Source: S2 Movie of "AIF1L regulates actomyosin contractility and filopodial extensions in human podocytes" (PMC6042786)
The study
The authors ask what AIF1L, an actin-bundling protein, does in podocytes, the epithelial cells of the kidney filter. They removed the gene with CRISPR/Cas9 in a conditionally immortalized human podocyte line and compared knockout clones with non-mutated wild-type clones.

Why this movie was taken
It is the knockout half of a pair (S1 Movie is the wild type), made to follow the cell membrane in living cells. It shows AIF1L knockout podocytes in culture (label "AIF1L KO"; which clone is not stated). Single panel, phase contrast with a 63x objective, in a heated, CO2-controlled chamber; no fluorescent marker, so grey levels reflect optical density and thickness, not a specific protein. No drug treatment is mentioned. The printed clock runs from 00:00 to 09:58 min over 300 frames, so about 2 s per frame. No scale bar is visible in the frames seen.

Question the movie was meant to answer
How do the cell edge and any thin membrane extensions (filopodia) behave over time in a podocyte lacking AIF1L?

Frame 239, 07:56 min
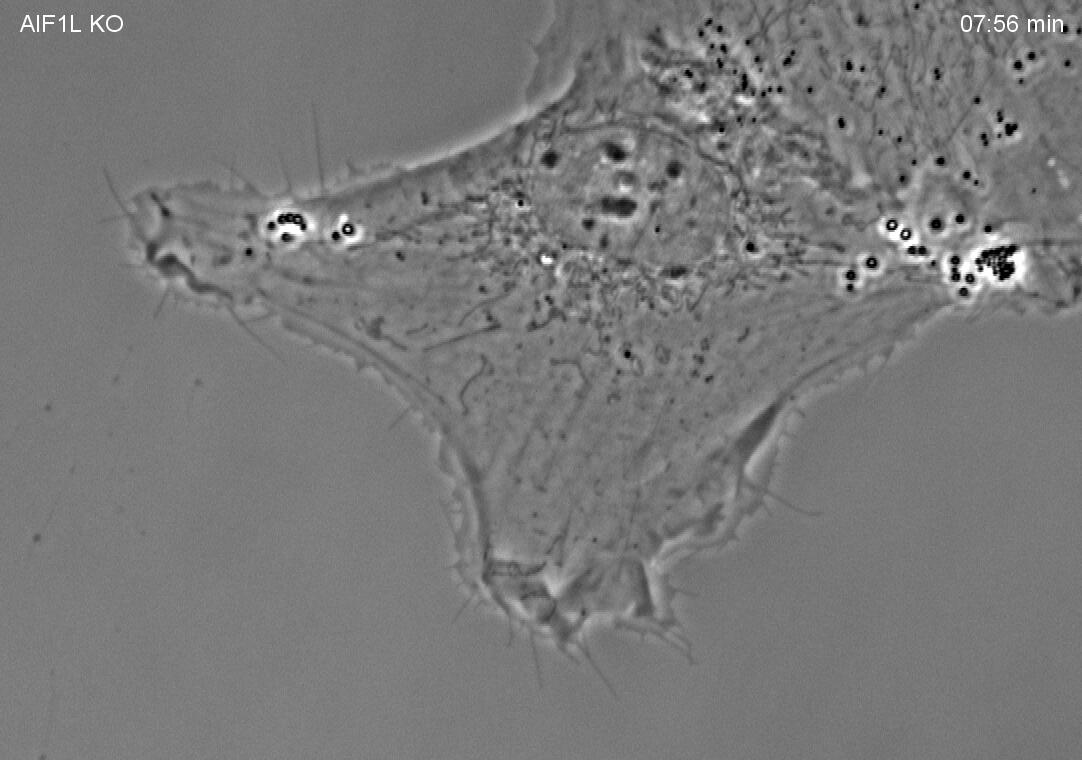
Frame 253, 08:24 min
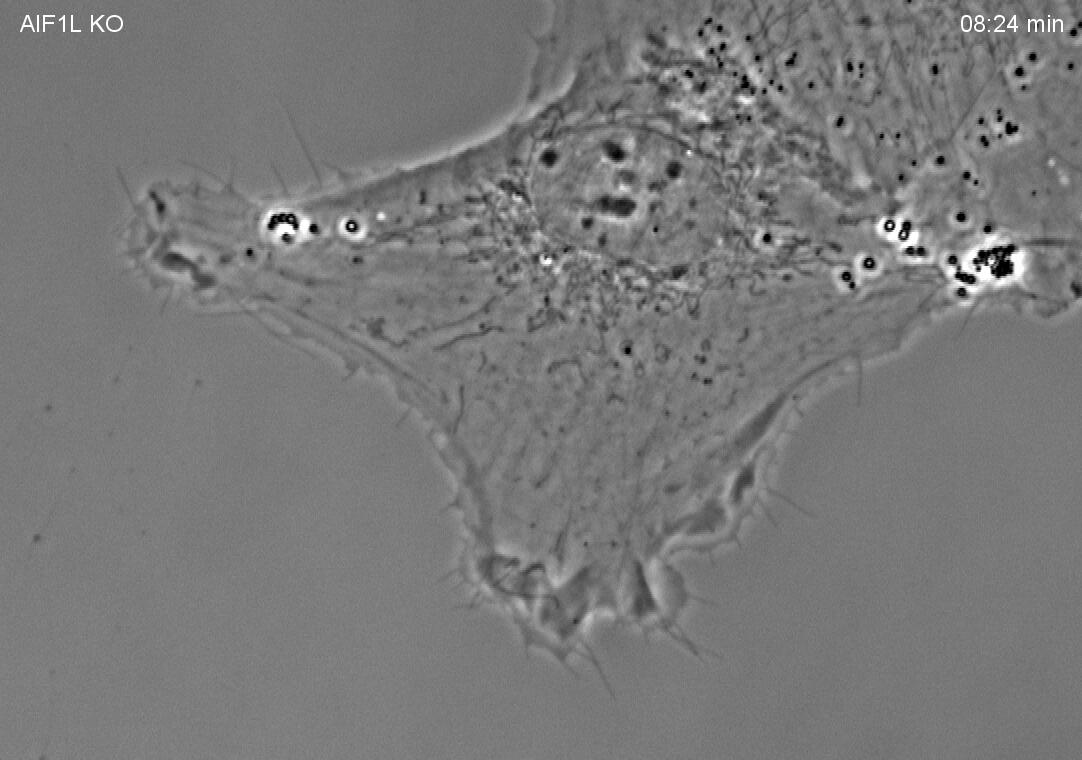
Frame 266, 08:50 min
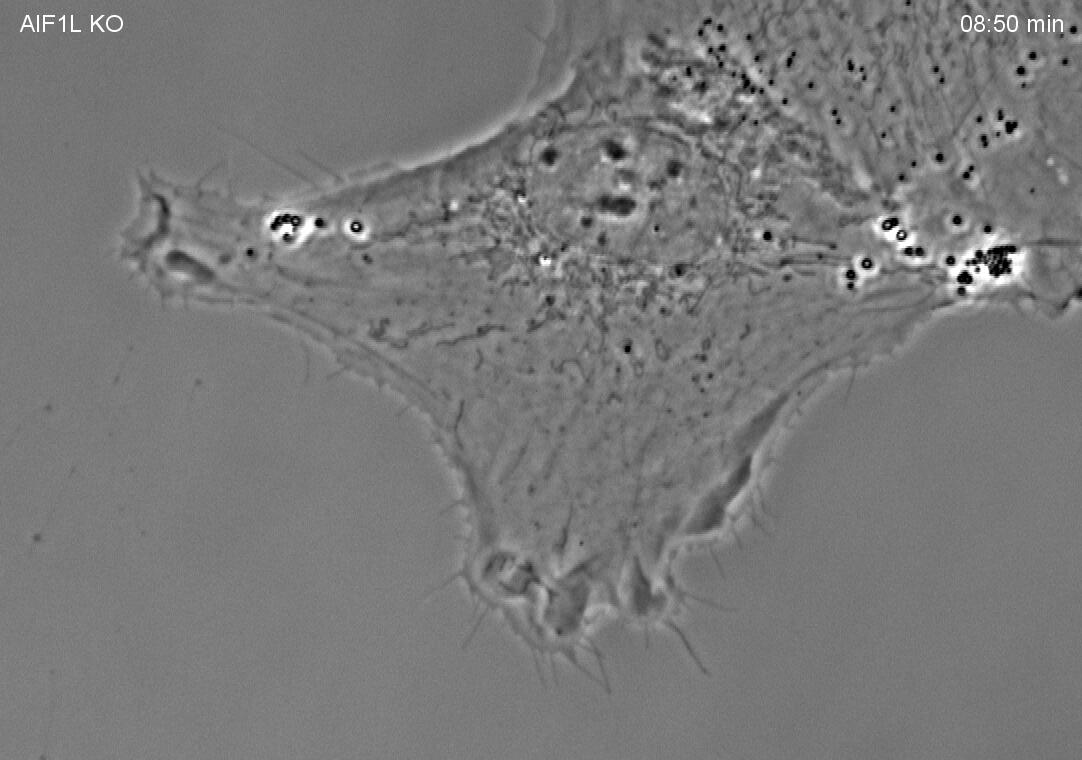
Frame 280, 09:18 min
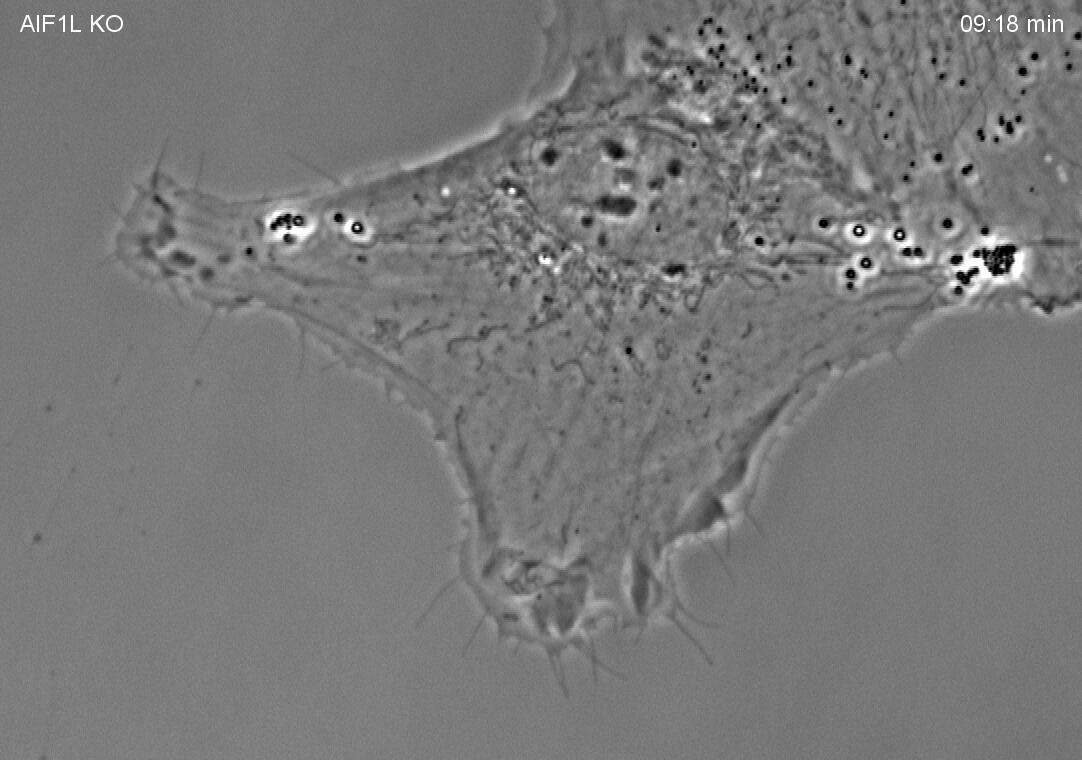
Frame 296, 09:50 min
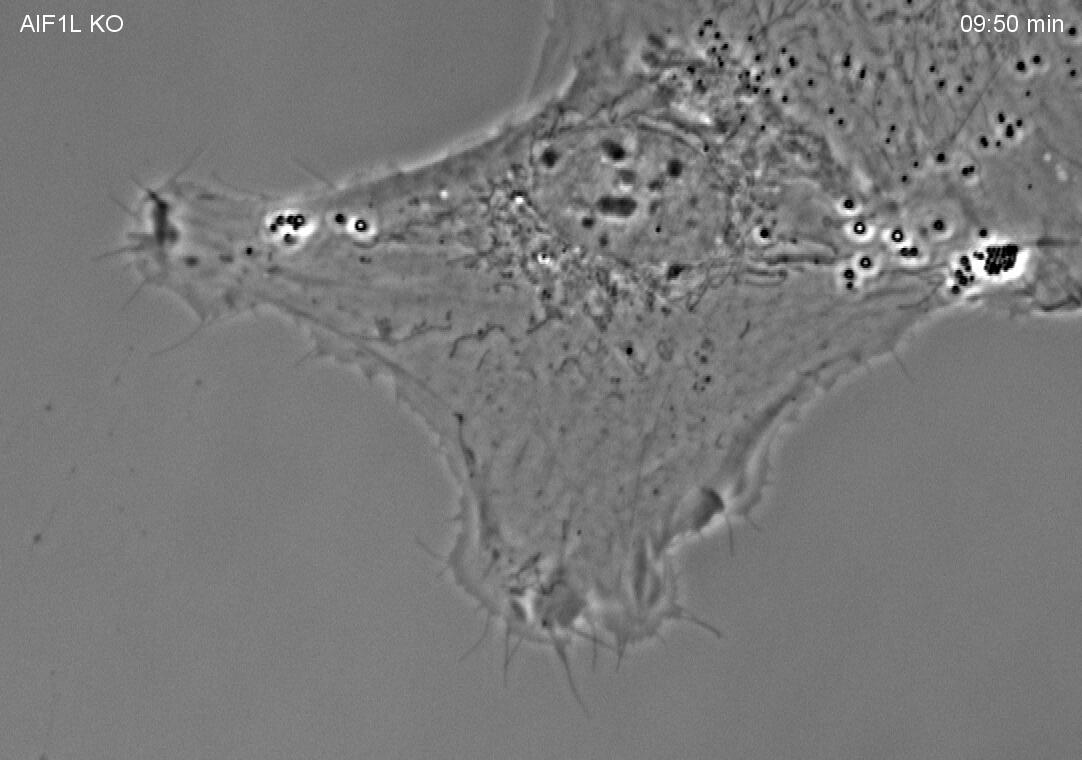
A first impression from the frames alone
Edge ruffles seem to close into ring-like or oval structures, possibly macropinocytic cups. The notes treat the folds as ruffles that flatten or are gathered inward. From about 08:24 to 09:06 (frames 253-274) the fold at the lobe's far corner looks like a closed loop with a paler centre. The knot beneath the arm tip is an outlined oval at about 08:24-08:50 (frames 253-266). Near the end (about frames 296-300) a rounded disc sits just behind the lobe tip. Established: ruffles that close on themselves can seal into macropinosomes. Inference: some folding here may take up fluid and recycle membrane instead of being a failed protrusion. Internalisation is not shown, and a crumpled sheet viewed from above could also look closed.

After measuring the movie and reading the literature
Edge folds look looped but release no vesicles
In one kidney podocyte lacking AIF1L, folds at the edge briefly look like closed rings, but none of the three named structures was seen to release a vesicle, and the one normal cell filmed makes a similar loop; whether any fluid is taken up was not tested.

Fluid uptake, sealing and rescue were not tested and cannot be from this movie, which shows one knockout cell with one wild-type partner. What can be asked is whether the rings exist and whether anything is seen to leave them. Of three named structures, one is a ring for about 10 s; none visibly releases a vesicle.

At the lower lobe's corner, a dark outline surrounds a paler centre in frames 255-260, about 2-3 um2, and only if a weak rim is accepted; with a firmer rim it closes in two frames. Its lower side is a thin thread that lies across the fold and overshoots it; when the thread shifts at 261 the loop opens. The next outline, 262-278, is an angular patch that breaks into a crossed mesh. The long-lived loop is a succession of overlaps.

The arm oval is a solid dark bar. A fold 110 px long shortens to 58 x 16 px and splits at frame 274. One piece fades; the other shrinks to about 1 um, rounds up and drifts 1.1 um inward. That drift is what an internalised body might do, but it stays dark. The lobe-tip disc was there by frame 252, similar in size and place at 300.

Published phase-contrast work scored macropinosomes as circular, bright bodies that detach from ruffles. A search on that basis recovered an obvious vesicle beside the arm droplet. Under the strict rim test it gave four knockout tracks and no wild-type track, but the three besides that vesicle are pale gaps or halos between folds when viewed in frames. Strong implanted rings were recovered 29 of 30 times, faint ones 4 of 30, so small or faint events remain possible.

The best candidate lies before the reader's window. At 208-228 one bright slot beside a fold rounds to under 1 um, brightens, and is gone at 229 without moving: a pocket that failed to seal, or a squeezed halo. Apparent closure without sealing is known from light-sheet work.

The wild-type cell closes an oval more firmly than the knockout does, for nine frames, 104-112. Late folding in the knockout lobe is denser than in wild type by loop count, but windows are not matched and rates cannot be compared from single cells.

The source paper reports edge oscillation and filopodia, using this cell in Fig 5; I found nothing in it on uptake or ruffle closure.

Conclusion: briefly looped folds are real; macropinocytosis is not supported. Ordinary ruffle overlap is the best account, about 80%.

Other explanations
A) True macropinocytosis at the named sites: about 5%. For: ruffles, and a closed-looking outline for 10-12 s. Against: 0 of 3 gives a circular bright vesicle that detaches. Sealing itself is untested.

B) Open or aborted cups that shrink back: about 10% for the named sites; more plausible for one earlier event. At frames 208-228 a bright slot beside a fold at (550,602), partly dark-rimmed, goes from 13 x 5.5 to 6.6 x 4.4 px (threshold 45); peak brightness rises from 59 to 82 and falls to 61; it moves less than 5 px and is gone at 229. It is bright and rounds up but does not detach or migrate. A phase halo squeezed between two folds would look the same, and a bright halo wedge takes its place.

C) Imaging artefact only (compression, drift, focus): about 2%. Folds move continuously and drift is about 1 px. Halo probably contributes to pale centres.

D) The remaining dark arm fragment is an internalised dense body: about 3%. For: it rounds up, persists to frame 300 and drifts inward. A similar dark body lies in that arm from frame 1 to 300, but its origin is not seen. Against: it is dark, and its twin faded.

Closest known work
Nearest: PMC4689489 (opened). Phase-contrast time-lapse of PDGF-stimulated fibroblasts; macropinosomes scored as circular, phase-bright organelles that dissociate from ruffles; it also states that most ruffles dissolve back into the membrane. Same: ruffles fold at the edge under phase contrast. Differs: here none of the three named sites yields such an organelle; no PDGF.

PMC8355319 (opened): macrophages by lattice light-sheet; with PI3K inhibited, ruffles that appear to close retract without keeping an organelle. Same: apparent closure is not sealing. Differs: drug, cell type, 3D.

PMC11507850 (opened): review; ruffles in phase contrast as dark waves that move inward and fade. Close match.

PMC10215110 (opened): review; AIF1, the relative of AIF1L, at ruffles and phagocytic cups. Motive only.

PMC4209866 (opened): podocyte fatty-acid review; no match for macropinocytosis.

Left as new: only that a podocyte without AIF1L shows this ordinary folding, in one cell.

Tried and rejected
Closed-loop counting as a knockout marker was rejected. At the lenient threshold loops occur in 62-98% of lobe frames and 46-96% of wild-type edge frames; a mitochondria-rich texture area gives 5.45 per frame. At the medium threshold the lobe rises to 62-70% of frames late on, against 0-24% at wild-type edges; this favours more looping in this knockout lobe, but windows differ in size and shape and the texture area still gives 1.03 per frame. Simple blob search in the lobe: too many texture hits.

Strict rim test (rim 0.85): 4 knockout and 0 wild-type tracks at each brightness threshold. This count goes against my reading if taken alone. One of the 4 is the droplet-side vesicle; the other three, at about (547,587), (629,620) and (571,618), are pale gaps or halos between folds when viewed in frames. The (529,593) candidate, which shifts about 13 px inward at frames 46-57, is a pale wedge between folds.

My first reading by eye that the wild-type oval was closed at frames 99-111 was corrected by measurement to 104-112. The earlier wild-type loop at 38-45 was seen by eye only. Literature searches found no podocyte macropinocytosis study in the searched subset.

